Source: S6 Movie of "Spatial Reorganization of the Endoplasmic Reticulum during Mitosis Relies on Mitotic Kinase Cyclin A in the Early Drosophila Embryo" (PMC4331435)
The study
The authors film living syncytial Drosophila embryos, in which many nuclei share one cytoplasm and divide in near synchrony beneath the surface. They inject inhibitors, double-stranded RNA or purified proteins to test how cell cycle regulators relate to the organisation of the ER.

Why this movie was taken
It is an add-back test. The embryo expresses Pdi-GFP (green, a protein of the ER lumen) and His2Av-RFP (red, a histone marking DNA in the nuclei). It was first injected with aphidicolin (blocks DNA synthesis) and cycloheximide (blocks protein synthesis) to hold it in interphase of cycle 11. Purified recombinant GST-Cyclin A was then injected during the recording break between 17:32 and 18:22 on the printed clock (frames 22 and 23). Single panel, single confocal plane, one frame about every 10 s; the clock runs from about 14:02 to 34:42 (min:sec). Scale bar 5 µm.

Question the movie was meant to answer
After Cyclin A is injected into an arrested embryo, do the ER and the DNA change in any way, and if so how, where and when?

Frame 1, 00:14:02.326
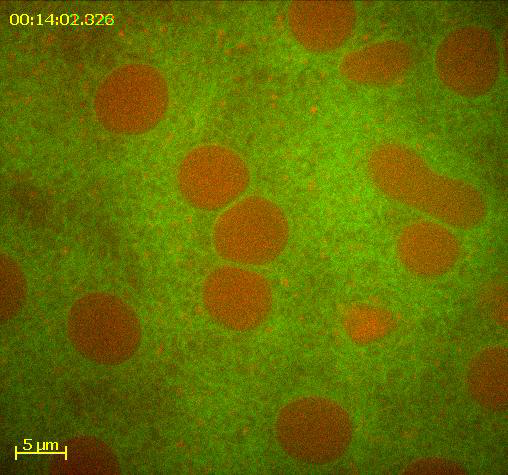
The syncytial embryo is resting in an interphase-like arrest. His2Av-RFP fills nuclei about 6-7 µm wide evenly, without condensed chromosomes, and Pdi-GFP is kept out of them by sharp boundaries, so the nuclear envelopes are probably intact. The ER lies as a fine, fairly even meshwork through the shared cytoplasm, squeezing between closely packed nuclei, with no strong build-up around nuclei or at any pole.

Normally these nuclei cycle every ten minutes or so, alternating S phase and mitosis almost without gaps. Newly made cyclins activate Cdk1, which drives chromosome condensation and spindle assembly; in other work on these embryos, the ER gathers around the nucleus and spindle poles as mitosis begins. Here aphidicolin stalls replication, which can engage the checkpoint that restrains Cdk1, while cycloheximide stops the embryo replacing its mitotic cyclins. Adding purified Cyclin A will therefore ask whether this one protein is enough to reorganise the ER, and whether the DNA responds with it.

The arrest is not pristine: nuclei are unevenly spaced, one is long and dumbbell-shaped, probably from failed separation or fusion, and a small one has brighter histone signal, perhaps damaged or partly out of plane. These irregularities predate Cyclin A and must not be credited to it.

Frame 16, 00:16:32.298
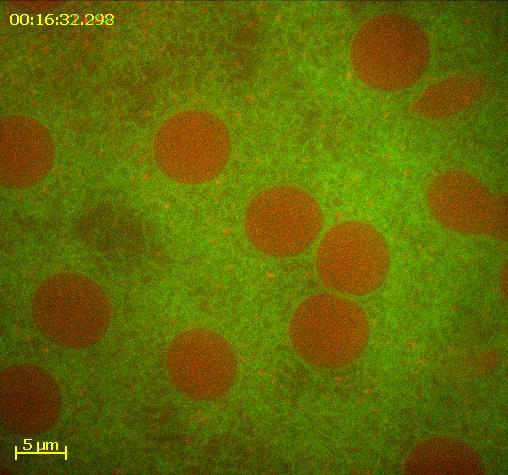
The embryo holds its arrest. Chromatin stays diffuse, with His2Av-RFP evenly filling smooth, round nuclei, and the ER remains a dispersed meshwork that stops sharply at the nuclear edge. About two and a half minutes is a large part of a normal cycle here, so the lack of condensation, ER gathering or nuclear breakdown suggests that Cdk1 activity remains too low for mitosis. This is the baseline before Cyclin A.

Arrest does not stop the cytoplasm moving: the nuclei travel roughly 8-10 µm in broadly one direction, carrying ER with them. They move unequally, and the central trio turns and spreads slightly, so bulk cytoplasmic flow probably adds to any embryo drift. Several nuclei look rounder or slightly larger, which could reflect growth, relaxed crowding or a different section through them.

The small, histone-bright nucleus fades almost from view, probably by leaving the focal plane. It may be sinking inward, as damaged nuclei do in other syncytial embryos, but a single plane cannot prove that.

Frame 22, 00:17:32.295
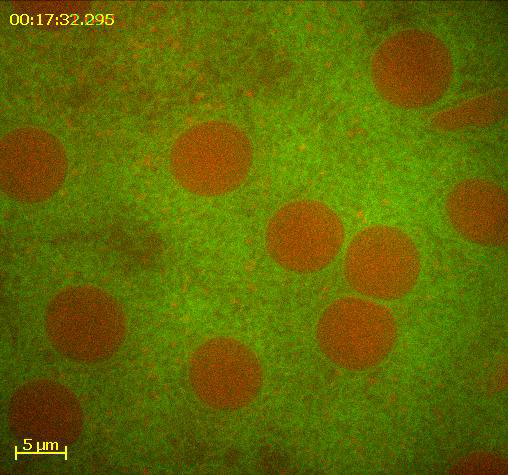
The embryo is still held in interphase in this last view before Cyclin A arrives. His2Av-RFP remains diffuse inside smooth-edged nuclei, and Pdi-GFP marks a dispersed ER that is still excluded from them, with no sustained gathering at their rims. Nothing suggests that Cdk1 activity is creeping up by itself. The three and a half minutes filmed so far therefore give a stable baseline, although a short one, and without a buffer injection they cannot rule out an effect of the injection itself.

The cytoplasm keeps flowing, carrying nuclei about 2-3 µm in the same direction, somewhat slower than before. The unequal steps and slight turning of the close trio again favour internal flow on top of any whole-embryo drift. The tapered nucleus near the flow's leading side becomes narrower, either stretched by flow or cut at another level. One round nucleus widens slightly while others barely change, so there is no clear, shared nuclear growth.

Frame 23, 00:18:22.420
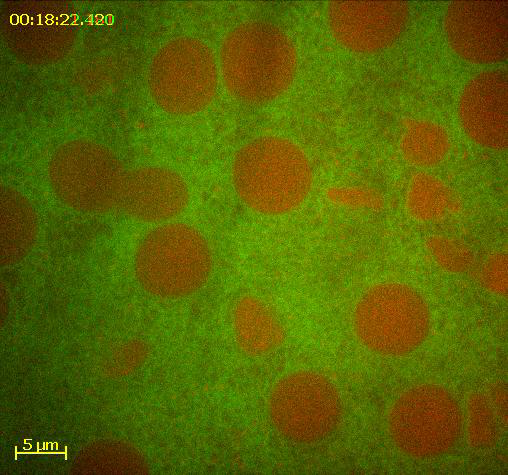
Within at most 50 seconds of receiving Cyclin A, the embryo still looks like an interphase embryo. His2Av-RFP fills the nuclei evenly, with no condensed chromosomes, and Pdi-GFP remains outside their edges, so the envelopes probably still hold. The ER is dispersed, and its patchy brightness between nuclei forms no consistent rim or polar cluster. Cyclin A probably still has to spread from the injection site, bind Cdk1 and build up active kinase, so this frame serves best as the starting point for the response.

The nuclei cannot be matched to those seen before the break: injection pushed the cytoplasm, or the embryo was repositioned. The new neighbourhood includes a joined, dumbbell-shaped pair and several small, angular nuclear profiles. The pair resembles the abnormality seen at the start, and the small profiles could be damaged nuclei or nuclei cut near their edges. Neither can be credited to Cyclin A, and later changes should be judged against this frame.

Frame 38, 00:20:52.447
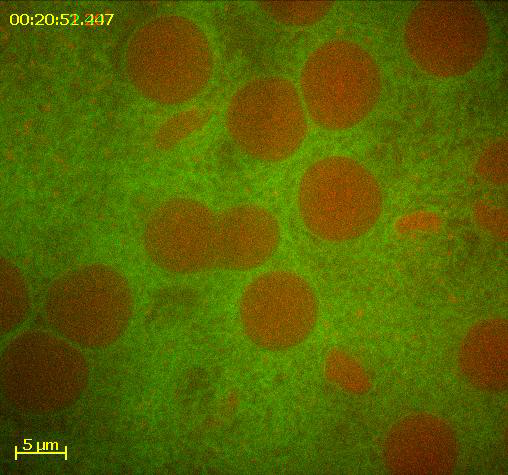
Two and a half minutes after the first post-injection view, the arrest still holds: His2Av-RFP stays diffuse in smooth-edged nuclei that exclude Pdi-GFP, so there is no visible chromosome condensation or envelope opening. The ER remains a dispersed meshwork. It is brighter in narrow channels between close nuclei, but no poles gather it and no rim builds up consistently across nuclei. Cyclin A may still be spreading or accumulating active Cdk1 here, so a delayed response remains possible.

The cytoplasm carries nuclei about 7-12 µm in a shared direction, fast at first, then slowing markedly, perhaps as the disturbance from injection relaxes. Unequal travel again indicates internal flow. Several nuclei look slightly wider and rounder, including one of the close upper pair, which could mean swelling, relaxed compression or a fuller section. The joined nuclei stay joined while their smaller lobe rounds up. One small histone-positive profile fades and another becomes clearer, probably as they shift through the plane.

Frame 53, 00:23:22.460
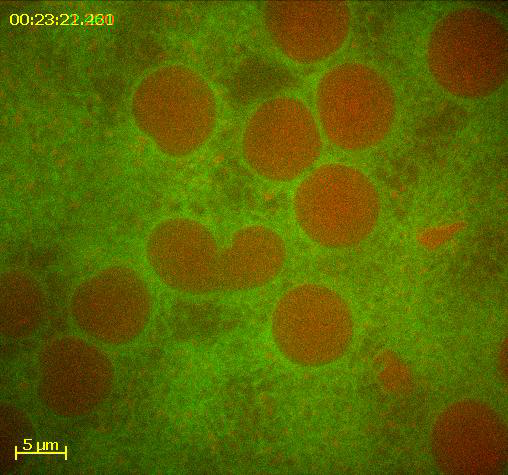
The ER is starting to respond about five minutes after Cyclin A was first on board, while the DNA shows no sign of joining in. Pdi-GFP just outside the nuclei, level with the nearby cytoplasm in the first post-injection view, has crept up to roughly 9% above it, with most of the rise after 22 minutes. The rim is clearest around the upper-left nucleus and the close group to its right. In a separate arrested embryo without Cyclin A, the same ratio stays flat at 1-4% for a quarter of an hour, so the rise fits membrane drawing onto the envelopes as Cdk1 activity climbs, though a focal shift could contribute. The ER-poor patches between nuclei also become more distinct, but that arrested embryo forms them too, so they are no sign of a response. His2Av-RFP remains diffuse and concentrated in the nuclei.

The joined nucleus progressively folds: the notch on one side deepens to roughly 2 µm and ER fills it, while the opposite side stays smooth. Microtubules or flow could be indenting the envelope, though tilting through the plane is possible. Its lobes remain connected, so this is not division.

After a near pause, nuclei resume moving about 22 minutes, by under 1 to about 5 µm and in different directions, which again points to internal flow.

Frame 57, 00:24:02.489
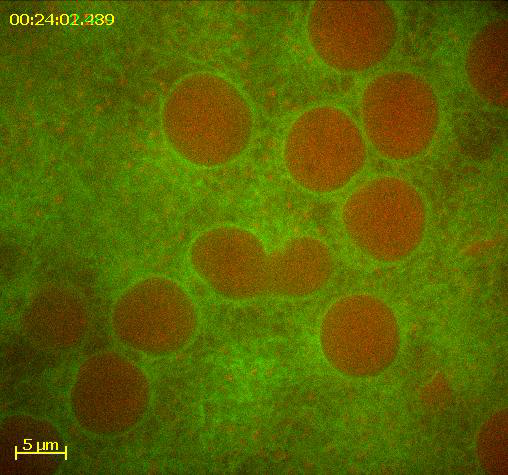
The ER response looks more convincing now, and it still comes without the DNA. Over these 40 seconds Pdi-GFP gathers into a thin, nearly continuous rim around more nuclei: the upper-left nucleus, the joined pair, the right-hand group and the dimmer nuclei at lower left. This probably reflects ER membrane drawing against the nuclear envelopes as Cyclin A raises Cdk1 activity, though no opposed polar caps are visible. His2Av-RFP remains diffuse and Pdi-GFP excluded, so there is no visible condensation or envelope opening.

The focal plane may also be moving: small histone profiles shrink or fade, and the ER-poor patches above and below the joined pair largely fill in. Those patches were therefore weak evidence for membrane redistribution; the shared rims are better evidence.

Cytoplasmic movement speeds up, carrying nuclei about 3.5-5 µm in a mostly common direction. The joined nucleus's notch sharpens, then widens again while its bridge persists, so its folding is not progressing steadily.

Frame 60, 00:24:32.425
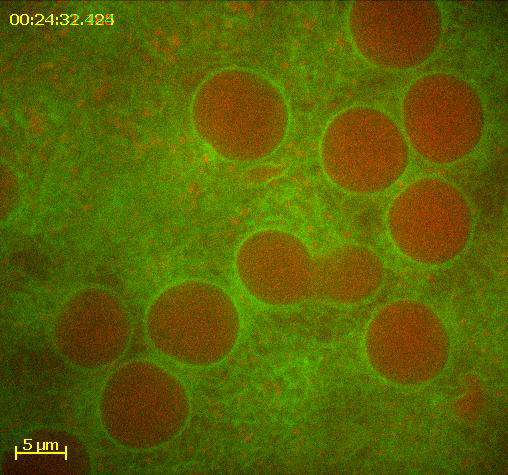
The ER keeps drawing in around the nuclei, and the DNA still does not join it. Pdi-GFP now forms a crisper rim around nearly every nucleus, including the dim lower-left ones, and thickens where the joined nucleus faces its left neighbour. No nucleus shows paired polar caps. His2Av-RFP remains diffuse and is still concentrated about 1.25-1.5 times above the cytoplasm in the clearly sectioned nuclei, so chromatin is not visibly condensing and the envelopes probably still retain their contents.

Nuclei widen unevenly in these 30 seconds: by roughly 0.5-1 µm at lower left, but only 0.1-0.4 µm above and to the right. Swelling should affect them alike, so the plane is probably moving toward the equators of the lower-left nuclei, and part of their sharper rims may be optical. Rims that sharpen around nuclei of nearly constant width, as at right, are the safer evidence. A thin, ER-lined histone profile appearing below the upper-left nucleus supports some change in depth.

The cytoplasm flows steadily, carrying nuclei about 3-4.5 µm in one direction. The joined nucleus's notch becomes shallower and its smaller lobe and bridge blur, probably as it tilts out of plane; the lobes are still not separating.

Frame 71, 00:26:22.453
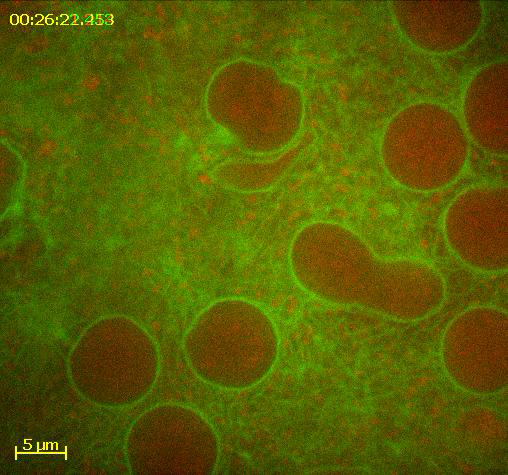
The embryo is crossing into mitosis: nuclei begin to lose diffuse histone, and the first envelopes buckle. His2Av-RFP was steady in most nuclei until about 25:30. By 26:22 it falls in nearly all of them together, from roughly 1.2-1.35 to 1.1-1.25 times the cytoplasmic level, while most widths hold. Free histone is probably escaping as the envelope becomes leaky, although lumenal Pdi-GFP stays outside; an arrested embryo without Cyclin A keeps its nuclear histone enrichment throughout. The upper-left nucleus starts declining earlier.

In the last 20 seconds, that nucleus dents sharply on two roughly opposite sides, and Pdi-GFP piles up in the lower-left dent, where a small patch was already gathering. Centrosomes and their microtubules probably press on the envelope and draw in ER, but neither is labelled. By 26:22, His2Av-RFP is already faintly mottled there and in the still nearly round lower-middle nucleus, so condensation begins with the denting. Perinuclear rims have sharpened further by then, so gathering at the envelope came first and local piling later. The left-edge nucleus is angular with bright ER attached, while most others stay smooth.

Flow slows and spreads the right-hand nuclei away from the upper-left one by about 4-5 µm. The joined nucleus's bridge and smaller lobe come back into focus, consistent with tilting.

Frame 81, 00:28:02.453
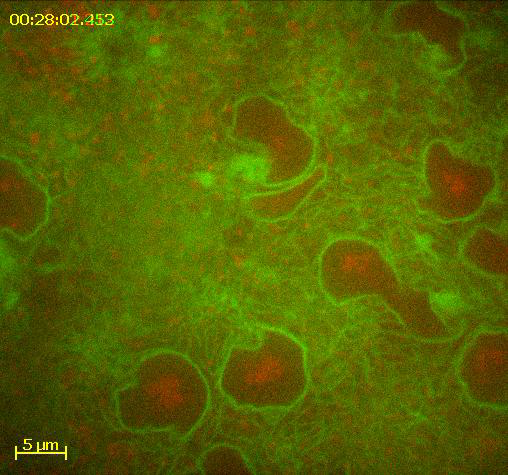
The DNA now clearly condenses, about three minutes after ER rims first sharpened and together with the spread of denting. The faint mottling in the upper-left and lower-middle nuclei becomes patchy within about 20 seconds and spreads to the right-hand and joined nuclei. His2Av-RFP then draws away from the envelope into central clumps about 3-4 µm wide, and the lower-left nucleus lags by roughly 30 seconds. Cyclin A-Cdk1 has probably reached the level for mitotic condensation despite the replication block, although individual chromosomes are not resolved. The clump in the upper-left nucleus weakens later, perhaps leaving the plane.

The ER response also spreads. Smooth nuclei buckle and shrink by roughly a third in section, and dense Pdi-GFP masses fill deep dents in the upper-left nucleus and the joined nucleus's smaller lobe. Forming asters probably gather ER and push inward; the fine ER strands now aligned between nuclei would fit this.

Pdi-GFP still stays out of the nuclear interiors, but as a lumenal marker it shows only that ER has not invaded. Around the clumps, diffuse His2Av-RFP has fallen to within about 10% of cytoplasm, so the envelopes have probably become permeable while their membranes persist. Untreated embryos normally turn granular well before their nuclei dent; here the two nearly coincide.

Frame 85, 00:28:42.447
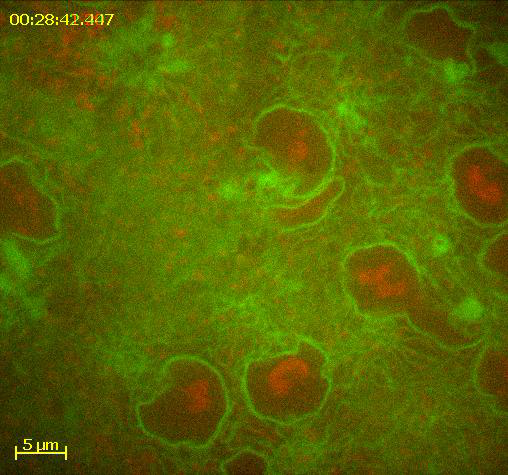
The embryo is moving further into a prometaphase-like state, with chromatin compacting while ER collects at discrete sites. In untreated fly embryos, bulk ER moves from the envelope to spindle poles only once the envelope breaks down (PMC6932760), which fits the lost histone retention here. His2Av-RFP sharpens into brighter, irregular masses about 3-4 µm long: curved in the lower-middle nucleus, lobed in the right-hand nucleus and the joined nucleus's larger lobe. That lobe's clump briefly fades before returning crisper, and the upper nucleus's reappears, so their earlier weakening was probably focal rather than decondensation. The thin crescent nucleus, the top-right nucleus and the joined nucleus's smaller lobe show no clear clump, so condensation remains uneven or partly out of plane.

ER masses stay beside the dents, though the upper nucleus's breaks into smaller patches. One cytoplasmic focus near the joined nucleus resolves into a ring about 1.5 µm wide, and near the top ER patches radiate around a dark centre away from any visible nucleus. These probably surround centrosomes; in other fly embryos, centrosomes can detach from nuclei or duplicate without them (PMC3154958), and blocking replication can uncouple the two cycles (PMC4051582).

Rims remain largely continuous, Pdi-GFP stays outside, and no spindle-shaped ER or chromosome separation is visible.

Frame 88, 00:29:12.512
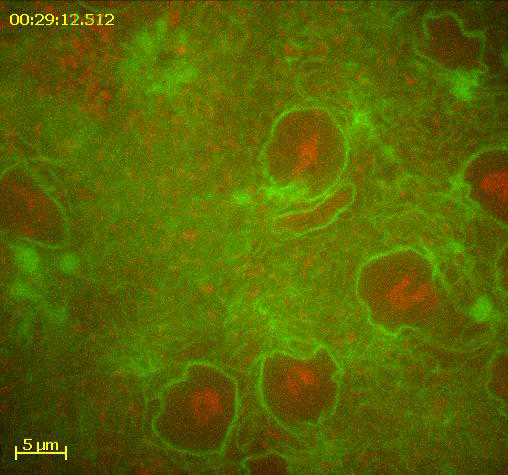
The embryo stays in its prometaphase-like state, with chromatin still condensing and ER gathering at more sites. His2Av-RFP sharpens into a bent, two-armed mass in the joined nucleus and a bar about 3-4 µm long in the upper nucleus, while the lower-left clump becomes compact and rounded. These are probably bundled, partly condensed chromosomes. The lower-middle clump dims, which may be focal, and no nucleus aligns or separates its chromatin.

Pdi-GFP builds up where the right-hand nucleus's left edge dents, and diffuse ER below the left-edge nucleus resolves into rounded foci, probably around centrosomes. The ring near the joined nucleus closes within 10-20 seconds into a solid spot, so it was probably one level through a cluster, not a distinct stage.

The upper nucleus's deep dent fills out while ER stays at its base, so indentation is not steadily progressive. The joined nucleus's smaller lobe loses its clear, ER-free interior; tilting is likelier than ER invading one lobe, because Pdi-GFP remains excluded from the other nuclei. That exclusion does not show that envelopes are sealed.

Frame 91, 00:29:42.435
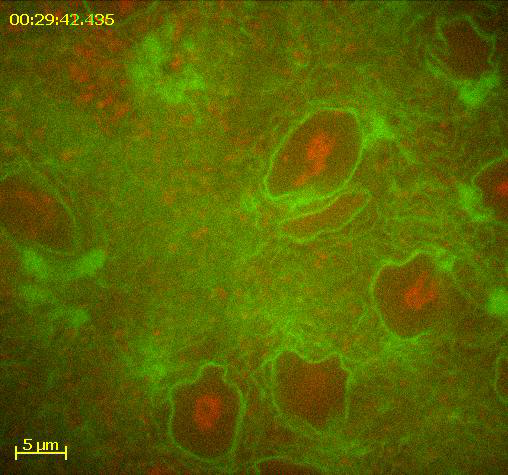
The embryo's nuclei are now being reshaped beside their ER masses, as if mitotic microtubules were pulling and pushing on envelopes that still exclude Pdi-GFP. The upper nucleus changes most: within about 20 seconds it stretches from nearly round to an oval roughly 11-12 µm long. Dense ER grows at one end, with only a weaker patch near the other. Its chromatin lies along the same axis, so this may be an early, lopsided spindle-like arrangement, though flow or tilting could contribute.

Elsewhere, ER thickens into a two-part mass outside the right-hand nucleus, while the joined nucleus gains a fresh dent and a larger ER focus nearby. Two foci below the left-edge nucleus move about 1 µm farther apart, perhaps following separating centrosomes. Near the top, the ER patches close into a ring about 7.5 µm wide around a dark centre, with no nucleus visible inside, so ER can collect away from chromatin in this plane.

The joined nucleus's two chromatin arms draw closer and the lower-left clump stays compact, but the lower-middle one fades to a diffuse signal, probably leaving focus. No chromatin separates, and the joined nucleus's incomplete rim alone does not establish envelope opening.

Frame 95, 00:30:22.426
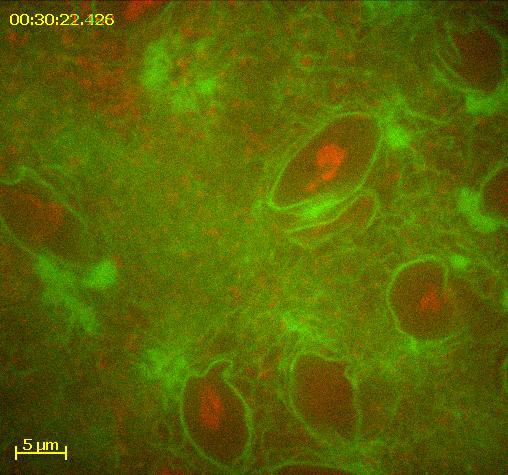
The embryo is probably moving from denting into early, disordered spindle formation. Several nuclei lose their buckles and become smooth ovals: the joined nucleus's dent vanishes within about 10 seconds, the two lower nuclei narrow more gradually, and the upper nucleus tapers to roughly 13-14 µm long. Their long axes differ, so flow alone is a weaker explanation than microtubules pulling envelopes taut between poles.

Pdi-GFP now runs in parallel layers beside the upper, lower-middle and top-right nuclei. These resemble the ER envelope that surrounds spindles in untreated embryos. In the joined nucleus, a straight ER strand runs about 3 µm inward from the compacting focus, between its larger lobe and the blurred smaller one; this is probably infolded envelope rather than ER entering. ER still marks mainly one end of the upper nucleus, so polarity remains incomplete.

In the upper nucleus, His2Av-RFP sharpens into a hooked mass trailing along the long axis, rather than a metaphase plate across it. A further nucleus slides in at the top edge with a dense, bar-like mass of its own, so strong condensation is not confined to one nucleus. The lower-middle nucleus stays diffuse, and no chromatin separates.

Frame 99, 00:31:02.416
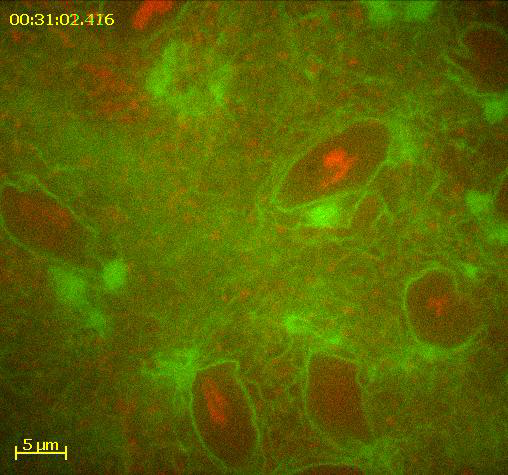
The embryo keeps sorting its ER into discrete bodies, as expected if each gathers around a separate centrosome, although centrosomes are unlabelled. Beside the right-edge nucleus, the two-part Pdi-GFP mass separates into foci roughly 4 µm apart. Between the upper and crescent nuclei, a flattened ER layer rounds up over about 20 seconds into a bright body. Some of the layers I likened to a spindle envelope were therefore probably this body's ER and the crescent nucleus's own envelope.

ER at the upper nucleus's tapered end instead loosens from a compact spot into a fan, perhaps as the aster spreads or tilts. The lower-left nucleus's notch flattens into a blunt end, with ER strands converging on one corner, consistent with microtubules tensing its envelope.

Chromatin condenses unevenly: the upper nucleus's mass resolves into arms and the lower-left's stays elongated along the nuclear axis, while the lower-middle nucleus remains diffuse and the joined nucleus's clump shrinks to a small patch, perhaps leaving focus. The top-edge nucleus shows the most compact chromatin, a curved bar about 4.5 µm long and 1.5 µm thick. It could be a plate seen edge-on, but it runs parallel to the visible envelope and the nucleus is cut off, so its spindle axis is unknown. No chromatin separates.

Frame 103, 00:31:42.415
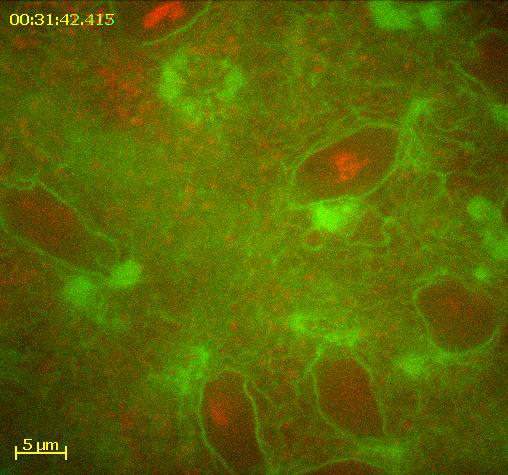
The embryo continues to organise ER at likely centrosomes, but most of its chromatin does not advance toward a metaphase plate. The left-edge nucleus lengthens toward two Pdi-GFP bodies at its lower end, which round up and sharpen, as if both asters sat at the same end. The joined nucleus, now showing a single smooth outline near the right edge, instead gains a compact ER body at its lower left, roughly opposite its existing focus. This fits a more bipolar arrangement, although its envelope is still broad and angular.

ER pressed beneath the upper nucleus enlarges over the last 20 seconds. At its right end, the fan briefly tightens and then draws out into a branched column, so the earlier loosening was not steady dispersal. The ER ring near the top, closed since 29:42, is now about 8 µm wide and divides into brighter arcs, perhaps as several asters share it.

The upper nucleus's chromatin arms draw into a more compact central mass, and the top-edge nucleus keeps its dense bar, while histone clumps in the lower-left and joined nuclei dim, probably from focus. Pdi-GFP stays out of nuclear interiors, and no chromatin separates.

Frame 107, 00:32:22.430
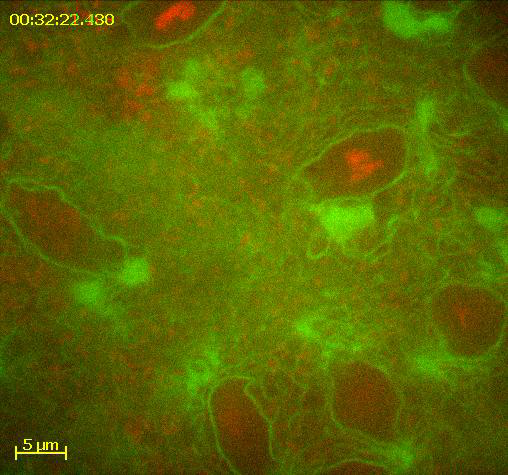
The embryo stays in its disordered, spindle-like state, with ER still being sorted into separate bodies but no common bipolar arrangement emerging. Between 31:52 and 32:02 the ER ring near the top breaks into several Pdi-GFP bodies, the main ones about 7 µm apart. No nucleus appears between them; they could surround several centrosomes or be a deeper level of the same structure.

Beneath the upper nucleus, the ER mass broadens along the envelope, while the column at its right end pulls clear of the rim, as if one aster stays pressed against the envelope and the other detaches. The crescent nucleus has shrunk to a small, curved-rimmed remnant at the mass's lower right, so that mass still lies between two nuclei. Conversely, the two bodies at the upper right join into a band, so separation is not uniform.

The lower-middle nucleus becomes blunter and the lower-left one regains an infold, so elongation is reversible or depth-dependent. The upper nucleus's chromatin shows distinct arms again, and the joined nucleus's clump sharpens; neither forms a plate or separates. The top-edge nucleus's curved bar is unchanged and intact. Pdi-GFP remains outside nuclear interiors.

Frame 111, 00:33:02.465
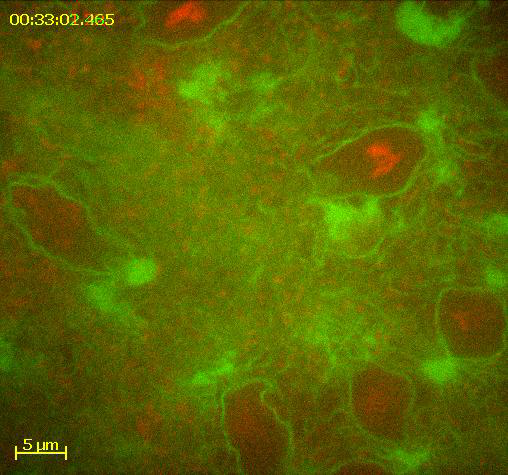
The embryo keeps subdividing and compacting ER around likely centrosomes, yet chromatin in the fully visible nuclei still does not align. Over about 20 seconds, the Pdi-GFP column beside the upper nucleus resolves into two bodies roughly 5 µm apart, the upper one touching the nuclear corner. This could reflect paired centrosomes, and it weakens my view that the whole column was detaching. Beneath the same nucleus, the ER mass becomes two-pronged: a small ER-poor pocket opens against the rim, and the right prong curves around the crescent nucleus's rounded remnant, so neighbouring nuclei may shape the mass as much as an aster does.

At the joined nucleus, ER at the lower left tightens opposite another compact focus, strengthening the case for two poles there. Above the lower-middle nucleus, by contrast, ER loosens into fine strands.

The upper nucleus's chromatin remains a two-armed clump without a plate or separation, and the top-edge nucleus's bar thickens. Pdi-GFP haze and a fainter rim appear at the upper nucleus's left end, which could mean a local gap in the membranes, but an oblique section is equally plausible; most nuclear interior still excludes ER.

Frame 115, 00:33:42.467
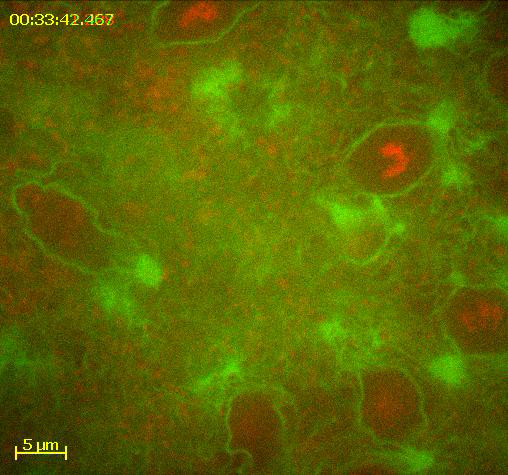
The embryo stays in a disordered, spindle-like state: chromatin becomes crisper in two nuclei but still does not align. In the upper nucleus, His2Av-RFP draws into a smooth C-shaped mass, while the tapered left end shortens by about 2 µm and the Pdi-GFP haze there clears. An oblique section therefore explains that haze better than the local membrane gap I raised. The joined nucleus's clump resolves into several pieces, probably condensed chromosomes coming into focus, and its upper-left corner is drawn toward an ER focus, as if an aster pulled on the envelope. The top-edge nucleus's bar instead loosens into a broad wedge as its envelope buckles, so it was not a stable plate, or it has turned.

Beneath the upper nucleus, the ER mass's right prong thins and joins a curved rim around a rounded area with weak histone signal. This area follows on from the crescent nucleus, so it is probably that nucleus grazed near its edge, with the ER mass between two nuclei.

ER at the upper right rounds up again, while the left-edge and lower-left nuclei gain small notches; neither sequence suggests steady progress toward bipolar spindles.

